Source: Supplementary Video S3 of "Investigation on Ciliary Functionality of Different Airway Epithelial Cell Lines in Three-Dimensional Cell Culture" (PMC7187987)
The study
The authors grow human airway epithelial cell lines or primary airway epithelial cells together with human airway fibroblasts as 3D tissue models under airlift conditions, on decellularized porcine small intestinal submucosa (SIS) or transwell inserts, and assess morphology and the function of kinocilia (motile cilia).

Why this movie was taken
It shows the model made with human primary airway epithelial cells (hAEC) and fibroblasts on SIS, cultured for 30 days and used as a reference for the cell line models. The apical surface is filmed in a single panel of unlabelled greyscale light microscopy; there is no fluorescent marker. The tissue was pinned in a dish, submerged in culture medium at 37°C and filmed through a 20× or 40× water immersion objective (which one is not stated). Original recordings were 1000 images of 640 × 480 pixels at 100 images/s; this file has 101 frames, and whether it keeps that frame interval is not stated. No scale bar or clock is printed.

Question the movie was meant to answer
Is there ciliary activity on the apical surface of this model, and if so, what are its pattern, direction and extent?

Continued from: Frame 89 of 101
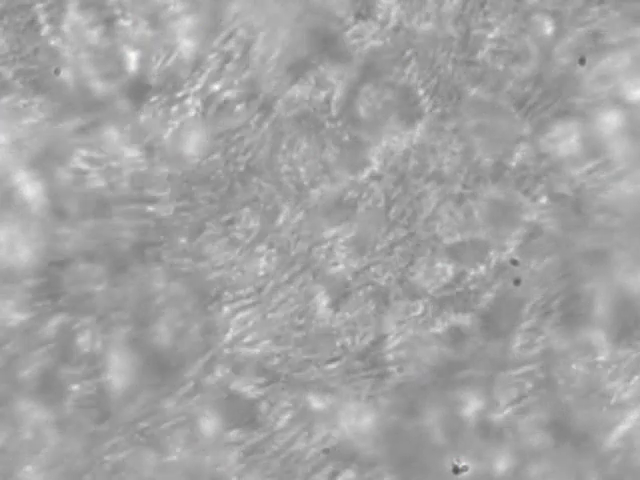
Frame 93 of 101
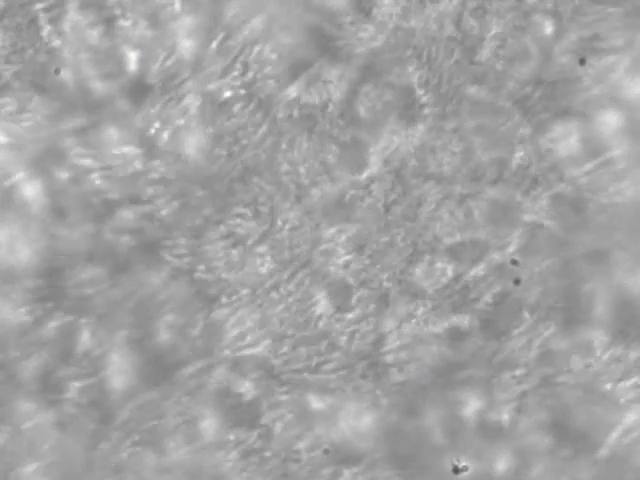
The cilia keep beating, and the lower-left cells hold their three-frame rhythm through three successive poses. Short bars seen in frame 88 return in 91, the rounder patch of 89 recurs in 92, now with a second bright patch beside it, and the narrow bright patch of 90 returns in 93. That makes the repeat more convincing than a single matching pose would.

The left-edge cilia of the central area instead alternate every two frames: they form thick parallel strands along a withdrawn margin in 90 and 92 and share a looser pose in 91 and 93, reaching outward in 91 and looking more curved and looped in 93. Just above, cilia are dotted in 91 and spread as flat streaks in 92 while their neighbour is withdrawn, so coupling stays partial.

If about one original image in ten was kept, a three-frame repeat could mean roughly 3, 7 or 13 Hz. Aliasing therefore hides even which region beats faster. Local axes persist, while stroke direction and transport remain unresolved.

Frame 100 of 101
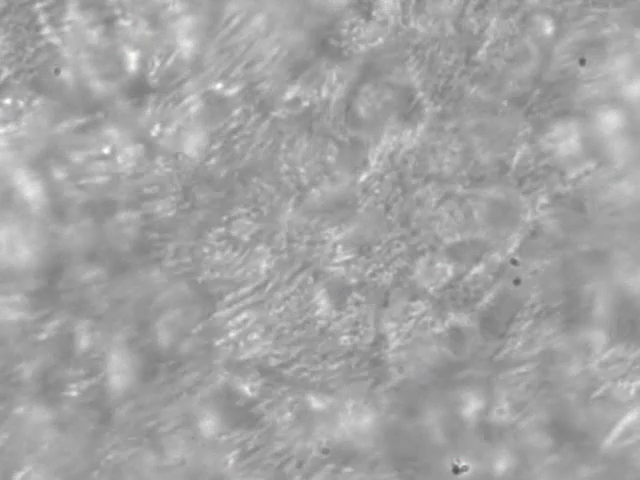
Multiciliated cells are still beating in the last images of the recording, and the lower-left cells keep their three-frame rhythm. Their bright patch looks alike in frames 93 and 96, 94 and 97, and 97 and 100, and small bright bars appear in 94, 97 and 100. The match is looser between 95 and 98 and between 96 and 99, as expected if a cycle lasts slightly more than three frames.

Just above the left edge of the central area, cilia cluster in 98 and 100 and spread flat in 99. The left-edge strands stay mostly near their margin but still alternate every two frames, so each group ends as it began, on its own rhythm. Coupling between these neighbours remains partial at most.

The culture has thus built a widespread, active ciliary carpet: a mosaic of small patches, each with a steady apparent rate and a locally shared beat axis, but with no visible tissue-wide synchrony. That is compatible with well-developed axonemes and local planar polarity, but stroke direction, true frequency and fluid transport remain unresolved.

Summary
Human airway epithelial cells in this culture have built a widespread carpet of motile cilia, and it beats throughout the recording. In each cilium, dynein motors slide microtubule doublets and bend the axoneme about a fixed basal body. By frame 9, strands were switching between long streaks and short dots while the cell apices beneath held still. Each small patch then kept one apparent rhythm from start to finish: about 2.1 frames at the left edge of the central area, 2.5 at the upper left and just over three at the lower left. Only briefly, as around 57-60, did the left edge become irregular. Neighbouring patches matched only intermittently, as slightly different rates drifted in and out of step, whereas local beat axes persisted. No region visibly stopped before the last image, frame 100; frame 101 is blank. The 100 images would last about 1 s at the original rate, but these repeats would then mean roughly 30-50 Hz, against 11-12 Hz in human airway cells (PMC8469815, PMC7468155). One original image in ten, about 10 s, is more plausible.

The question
The movie answers the question partly. Activity is clear: cilia re-pose from frames 1 to 9 and still do so at 98-100. The extent is broad: a rhythm stands out over about 64% of the field, including blurred zones (33), whereas the same measure found almost none in another, largely still culture of this study. Focus probably hides more, and one field cannot represent the tissue. The pattern is repetitive bending in a mosaic of patches, with locally shared axes that differ between regions (45) and no visible tissue-wide synchrony or travelling wave (25, 85). Direction is not answered: sparse sampling does not separate effective from recovery strokes, and the fixed specks lie on the optics, since they recur at the same places in another culture's recording, so nothing reports transport. True frequency also remains hidden by the unknown frame interval and aliasing.

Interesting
Patches kept different apparent rates, steady through the recording, and similarity of rate fell to chance within about one or two apparent cell widths. Each cell or small group therefore probably runs its own rhythm, too weakly coupled to lock with its neighbours (61-65, 81-93). I am fairly sure of the mosaic but unsure how large the true differences are, because aliasing can stretch 1-2 Hz into two- and three-frame repeats. The original 100 images/s recording could give a frequency and phase map; raising medium viscosity would test coupling.

Beat axes differed between regions, from about 45 degrees at the upper left to nearly flat at the far left, yet each stayed within a few degrees throughout. This suggests local planar polarity without a tissue-wide cue. I am fairly sure of the axes but not of the cause, since surface tilt could contribute. Staining basal feet and VANGL1 after filming, tracking beads, and culturing under directional flow would test this.

A smooth, rounded apex in the central area was repeatedly obscured and revealed (58-61, 82-85). It is probably a non-ciliated or secretory cell swept by neighbouring cilia, so gaps need not interrupt the active surface. I am moderately sure of the sweeping but unsure of cell type. MUC5AC and acetylated tubulin staining of the same field, with beads crossing it, would test both.

